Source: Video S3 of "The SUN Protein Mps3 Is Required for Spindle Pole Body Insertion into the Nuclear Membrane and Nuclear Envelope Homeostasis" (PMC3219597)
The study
The authors use budding yeast (Saccharomyces cerevisiae) to ask what Mps3, a SUN-domain protein of the nuclear envelope and spindle pole body, does in dividing cells. They compare wild-type Mps3 with a point mutant, Mps3-G186K, each expressed from a galactose-inducible promoter in cells that also keep the normal MPS3 gene.

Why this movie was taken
It is one of a set of live films of induced cells with or without added chemicals. Here GAL-MPS3-G186K cells are in medium with 2% raffinose and 2% galactose (inducing expression) plus 5 mM oleic acid, a fatty acid used to alter membrane lipids. Red is HDEL-dsRed, marking the nuclear membrane and ER; green is Pus1-GFP, marking the nucleus. Single panel; confocal, each frame a maximum projection of a z-stack (17 slices, 0.7 µm apart). The caption gives 23°C. The printed clock runs from 60.00 to 208.48 min, matching the stated imaging start 1 h after galactose addition; 117 frames, about 1.3 min apart. Scale bar 5 µm.

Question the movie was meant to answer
How do nuclear shape and nuclear division behave over time in cells expressing Mps3-G186K in the presence of oleic acid?

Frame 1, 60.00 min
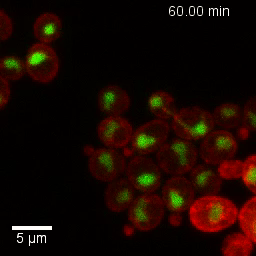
These budding yeast divide by closed mitosis: the nuclear envelope never breaks down, so a spindle inside it must stretch the nucleus through the bud neck before it splits. The spindle pole bodies that organise this spindle sit embedded in the envelope, and Mps3 acts both there and in the inner nuclear membrane. Envelope growth, pole-body insertion and division are therefore coupled. The experiment asks how nuclei behave when Mps3-G186K is induced over normal Mps3 while oleic acid alters the membrane lipids.

One hour into galactose, the population is asynchronous. Several mothers have small buds that hold HDEL-dsRed but no Pus1-GFP, so ER has entered the bud while the nucleus stays in the mother. One large cell and its smaller partner each contain a Pus1 mass, with a thin HDEL- and Pus1-bearing strand running between them. This is probably a late-anaphase nucleus, so at least this cell seems able to extend its nucleus across the neck.

Many other nuclei are lobed or elongated rather than round. That could be early envelope expansion or indentation by the vacuole, and the projection flattens their shape. HDEL-dsRed differs strongly between cells, probably through uneven reporter expression, so its brightness alone does not measure membrane amount.

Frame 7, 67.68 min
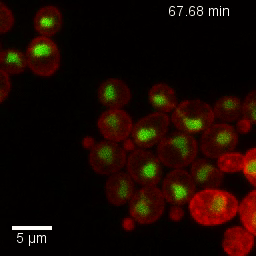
The late-anaphase pair is finishing nuclear division. Its bridge between mother and daughter loses most of its Pus1-GFP in the neck, yet a thin HDEL-bearing thread can still be followed there at 67.68 min, so fission has not yet been seen. The two nuclei draw together meanwhile, from about 6.5 to 5.3 µm between their centres, while the daughter nucleus stays compact. This fits a spindle that has broken down and stopped pushing the nuclei apart, with nucleoplasm draining from the narrowing bridge before the envelope parts.

The small buds enlarge slightly and carry HDEL-dsRed without Pus1-GFP, so bud growth and ER inheritance continue while their nuclei remain in the mothers. That is expected before anaphase and does not yet show a block.

Several undivided nuclei, including one with a tapered extension, keep their irregular outlines, so these are not momentary deformations. Excess envelope or pressure from a vacuole could hold them in shape; without a vacuole marker, the two cannot be separated.

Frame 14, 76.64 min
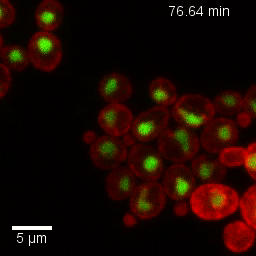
Nuclear division completes in the early pair: the thread through the neck is gone from about 69 min, one time point after it was last visible, as expected if the envelope has undergone fission. The mother's nucleus has not rounded up, though. Pus1-GFP spreads into a crescent with a tapering arm, edged by HDEL-dsRed and lengthening to about 3 µm, around a cytoplasmic region nearly free of both markers. That region is probably the vacuole, with slack envelope draping around it.

Elsewhere nuclei reshape rather than divide: no bud gains Pus1-GFP, and no new bridge crosses a neck. The dimmer cells' buds are still small and barely larger, so most of these cells are probably before anaphase, and nine minutes without division is not evidence of a block. An elongated bud among the strongly HDEL-labelled cells at the edge of view is larger and also Pus1-free.

One undivided nucleus near the colony centre stays elongated, whereas a flattened nucleus in the separate group becomes more compact. Envelope shape is therefore still pliable, and neither persistent nuclear expansion nor a rescue by oleic acid can be read from this yet.

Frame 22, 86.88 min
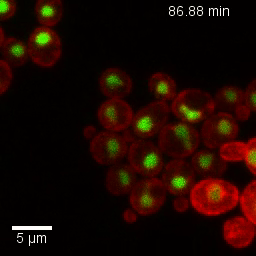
The nuclei keep remodelling without dividing: no Pus1-GFP enters a bud and no new bridge forms. Several envelopes do relax. Near the lower edge of the group, a mother's long nuclear arm fades into a more compact Pus1 mass, and its neighbour's nucleus rounds up on the side facing its small bud, which could be positioning before anaphase. Relaxation is not uniform: the dim central nucleus stays elongated, and the post-division mother's crescent keeps its length of roughly 3 µm around the marker-poor region. Partial retraction in some cells suggests their extensions are pliable envelope, perhaps shaped by the vacuole, rather than permanent growth.

Among the strongly HDEL-labelled cells at the edge of view, an elongated bud and a large round cell, apparently another bud, contain ER but no visible Pus1-GFP. Nuclear entry could be late there, but the mothers are partly out of view, so a delay remains only a possibility.

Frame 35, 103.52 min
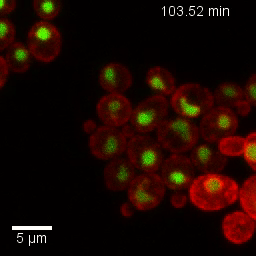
The nuclei still change shape without dividing: no Pus1-GFP enters a bud, and no bridge crosses a neck. In the lower-edge mother the relaxation proves temporary. Its compact Pus1 mass bends into a crescent by about 96 min and ends lobed, with a faint arm again, so the earlier retraction was a passing conformation. Its neighbour's nucleus lengthens toward the small bud, broadens, then rounds up within minutes, which resembles cytoplasmic microtubule pulling but is not committed anaphase.

The post-division mother keeps its crescent around the marker-poor region, only a little shorter, and the dim central nucleus stays elongated. Slack envelope pressed by the vacuole would explain both the lasting bends and their fluctuation. In the large HDEL-bright cell, by contrast, a compact nucleus drifts about 0.3 µm closer to the cortex with its HDEL rim intact.

The buds barely grow. Slow growth at 23°C on raffinose and galactose, or imaging stress, could therefore explain the missing divisions as well as a mitotic delay could.

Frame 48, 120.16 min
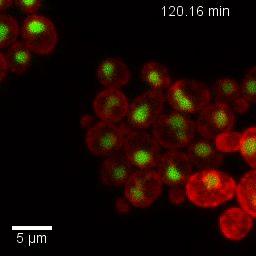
The nuclei keep deforming inside the mothers, and none divides. The dim central nucleus changes most: its elongated body tapers, then from about 111 min narrows into a larger and a smaller lobe joined by a faint Pus1-GFP waist. Both lobes stay in one cell body with no clear bud, so a vacuole indenting slack envelope is likelier than anaphase, though a spindle stretching within the mother cannot be excluded.

The post-division mother's crescent straightens into a rod, and the lower-edge mother's nucleus thins into a main mass with a faint arm. Its neighbour's nucleus flattens, then forms a short tip pointing away from the small bud, so it is not entering that bud.

Bud size adds a clue. A purely mitotic block should let buds enlarge around undivided nuclei, yet these small buds have barely grown in an hour. Slow growth or imaging stress probably contributes, so the missing divisions cannot simply be assigned to Mps3-G186K or oleic acid.

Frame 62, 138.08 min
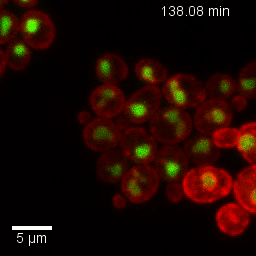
The nuclei keep reshaping without dividing, and no Pus1-GFP enters a bud. The clearest event is in the lower-edge mother's neighbour: the nuclear tip facing away from its bud grows by 129 min, thins to a narrow Pus1-bearing strand at about 132 min, and is gone by 136 min, leaving a compact nucleus. Such brief extension and recoil suggests a small pull on slack envelope, perhaps by cytoplasmic microtubules or a vacuole contact, rather than anaphase.

The dim central nucleus arches into one continuous body near 129 min before its waist fades again. Since the lobes rejoin, vacuole indentation is better supported than chromosome segregation. The post-division mother's nucleus likewise bends, then becomes bilobed, still without a bud.

In the HDEL-bright cell, the compact nucleus moves inward from the cortex, its rim intact. The neighbouring round, apparent bud holds internal HDEL but no visible Pus1, so this is ER, not evidence of nuclear entry. The neighbour's small bud enlarges only slightly, so slow growth remains a plausible contributor.

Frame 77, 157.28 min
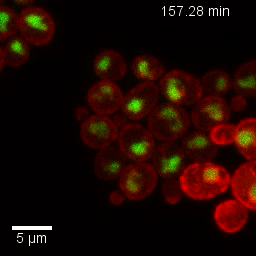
Nuclear shape keeps changing while no nucleus divides: no Pus1-GFP enters a bud and no bridge crosses a neck. The clearest shift is in the large cell of the separate group. Its compact nucleus elongates by 142 min, flattens into a bar by 147 min and stays extended. No bud is visible there, so slack envelope spreading around a vacuole is likelier than anaphase, though an internal spindle cannot be excluded. A nucleus beside the elongated HDEL-bright bud, compact until now, also stretches, from about 2.1 to 2.6 µm, so deformation is spreading to more cells.

The lower-edge mother's neighbour turns angular around 144–147 min, then oblong, as if pulled or pressed at several points. Its bud, unchanged for about an hour, now starts to grow, lengthening by roughly 0.7 µm while holding only HDEL-dsRed. This cell is therefore resuming growth rather than sitting in a late mitotic arrest. The post-division mother's two lobes merge into a broad crescent, while the dim central nucleus keeps its two linked lobes. In the HDEL-bright cell, the still compact nucleus returns to the cortex.

Oleic acid has therefore not made nuclei uniformly round, but without untreated cells a partial effect cannot be judged.

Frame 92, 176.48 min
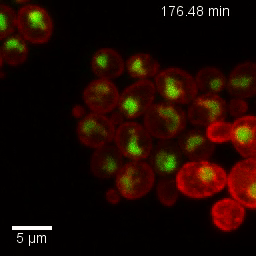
Nuclear deformation spreads to more cells while no bud gains Pus1-GFP. In the mother just beside the lower-edge pair, a nucleus that was compact at about 160 min sends out a blunt arm by about 164 min, which reaches well across the cell by 168–171 min and persists. The nucleus beside the elongated HDEL-bright bud also sends out an arm, richer in HDEL-dsRed than in Pus1-GFP and about 3 µm long with the nuclear body. One dense body plus a dimmer arm inside one cell looks more like an envelope flare than anaphase. In the post-division mother, a faint HDEL-rich, Pus1-poor area appears in the crook of the crescent from about 161 min, perhaps excess nuclear membrane or ER gathering there.

In the separate group, the bar-shaped nucleus pinches into two linked lobes around 168–173 min, then regathers into a broad mass with a tail. The dim central nucleus again becomes one arch. These reversals argue against segregation. In the lower-edge mother's neighbour, a cleft comes and goes, leaving a dense Pus1 crescent beside a dimmer expanse. Its bud lengthens by a further 0.6 µm or so, still Pus1-free.

The HDEL-bright mother with the elongated bud keeps a compact nucleus near the neck, yet the bud has neither grown nor received it. That fits a pre-anaphase wait, but could equally reflect general slowing. Compact and lobed nuclei thus still coexist under oleic acid.

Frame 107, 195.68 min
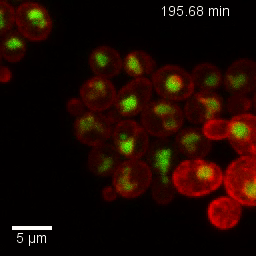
One nucleus finally enters a bud, the first visible transit since the early division. In the lower-edge mother's neighbour, the nucleus still changes shape until about 189 min, becomes a wedge pointing at the neck by 193 min, and by 195.68 min has a small Pus1-GFP knob beyond a narrow waist at the neck, holding roughly 6% of the Pus1 signal. Spindle elongation or dynein pulling on cytoplasmic microtubules would drive this; without a spindle or chromosome marker, the start of anaphase is likely but unproven. The bud had first grown to about twice its earlier length, so much of the wait reflects slow bud growth. The cell is not permanently blocked, though whether it completes division remains open.

Elsewhere nuclei only remodel. In the mother beside the lower-edge pair, the arm fades while a small Pus1 lobe pushes out from another part of the nucleus by 193 min, probably still joined by thin envelope. The dim central nucleus becomes two lobes again around an HDEL-lined gap. The post-division mother's nucleus, a crescent for most of the movie, draws into a round body against an HDEL-rich, Pus1-poor patch, perhaps excess membrane. The compact nucleus beside the elongated HDEL-bright bud still waits at the neck.

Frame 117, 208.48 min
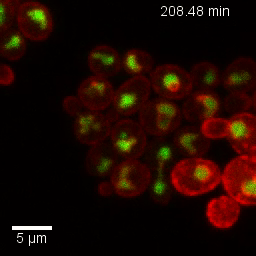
The lower-edge mother's neighbour carries its nucleus through anaphase, which confirms the onset I could only suspect. Pus1-GFP runs continuously through the neck at 199.52 min, forms a dumbbell by 202 min, and by about 205 min sits in two compact masses joined by a thin, HDEL-bearing bridge. The bud's share of Pus1 rises from about 6% to over 40% in some nine minutes, and the masses end about 4 µm apart. Spindle elongation probably drives this, drawing nucleoplasm toward the poles. The bridge remains at 208.48 min, so fission is not seen. A side flare on the mother nucleus shrinks meanwhile; splitting one volume into two needs more envelope, so slack membrane may be used up here.

This cell's long wait therefore came before anaphase, much of it while its bud was small, while nuclear elongation itself took only minutes. Its Mps3-G186K level is unknown.

The other nuclei stay undivided. The uppermost cell's nucleus stretches into a bar, the dim central one reconnects its lobes around a Pus1-poor region, and the post-division mother keeps its HDEL-rich patch against a now rounded nucleus. The HDEL-rich arm beside the elongated HDEL-bright bud also brightens. Shape defects thus persist in oleic acid, though without controls neither partial rescue nor mitotic delay can be assigned.

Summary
Yeast nuclei divide inside an intact envelope, so a nucleus needs both spindle force and enough membrane to stretch through the bud neck. One nucleus, already extended between mother and daughter at 60.00 min, lost its bridge at about 69 min. No nucleus then visibly entered a bud until about 195 min, when the lower-edge mother's neighbour began anaphase. It formed a dumbbell by 202 min and two compact Pus1-GFP masses by about 205 min, still joined by a thin bridge at 208.48 min.

In between, nuclei arched, lobed and recoiled inside the mothers, often around marker-poor regions that are probably vacuoles. Most were fairly compact until about 140–160 min; the share with clearly lobed or bent outlines then roughly doubled, to about a third. The post-division mother did the reverse: its long-lived crescent rounded up late, against an HDEL-rich patch. Buds received ER long before nuclei. The bud that later took in a nucleus paused for about an hour, resumed growth near 140 min and doubled in length before anaphase.

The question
Partly answered. With Mps3-G186K induced in oleic acid, nuclear shape was abnormal but pliable, and many lobes and arms persisted at the end, so oleic acid did not keep all nuclei round. Division remained possible, as the bridge loss at 69 min and the anaphase at 195–208 min show, although fission of the second was not seen. Most nuclei did not divide. The companion films help only a little. Wild-type Mps3 without oleic acid shows at least four bud entries. Untreated Mps3-G186K shows one clear entry, which took roughly 30–40 min to form two masses, against about 10 min here, and kept a visible bridge until about 155 min. That fits easier division in oleic acid, but rests on one cell each. Late loss of roundness also occurs in the wild-type film, in about a fifth of nuclei, so part of it may come from prolonged imaging or crowding rather than the mutant. Rescue cannot be judged from these few cells, with no measure of Mps3-G186K level.

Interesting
1. HDEL-rich, Pus1-poor patches build up beside nuclei late: in the post-division mother from about 161 min, as an arm in the cell beside the elongated HDEL-bright bud from about 165 min, and in a third cell near the end. Mps3-G186K is known to add up to eight extra nuclear membrane bilayers (PMC7058695), so they could be stacked envelope that excludes nucleoplasm; ordinary ER piled against the nucleus is also possible. Fairly sure they are real, unsure of structure. Test by correlative electron microscopy with nuclear pore and nucleolar markers.

2. The strongly HDEL-labelled cells keep compact nuclei while most dimmer neighbours deform. Perhaps they express less Mps3-G186K, or their ER state buffers the envelope. Low confidence: there are few such cells, and at least one dim cell also stays compact throughout. Test by tagging Mps3-G186K and correlating its level with shape, HDEL signal and lipid droplets. Two HDEL-bright cells have large buds, or apparent buds, without visible Pus1-GFP throughout, which could be mitotic delay; pole-body and spindle markers with checkpoint deletion would test that.

3. The dividing nucleus loses its flare and becomes two compact masses. Anaphase may consume slack envelope. Plausible but one cell, and the post-division mother shows a nucleus can also round up without dividing. Test by measuring envelope area and volume in three dimensions through many divisions.

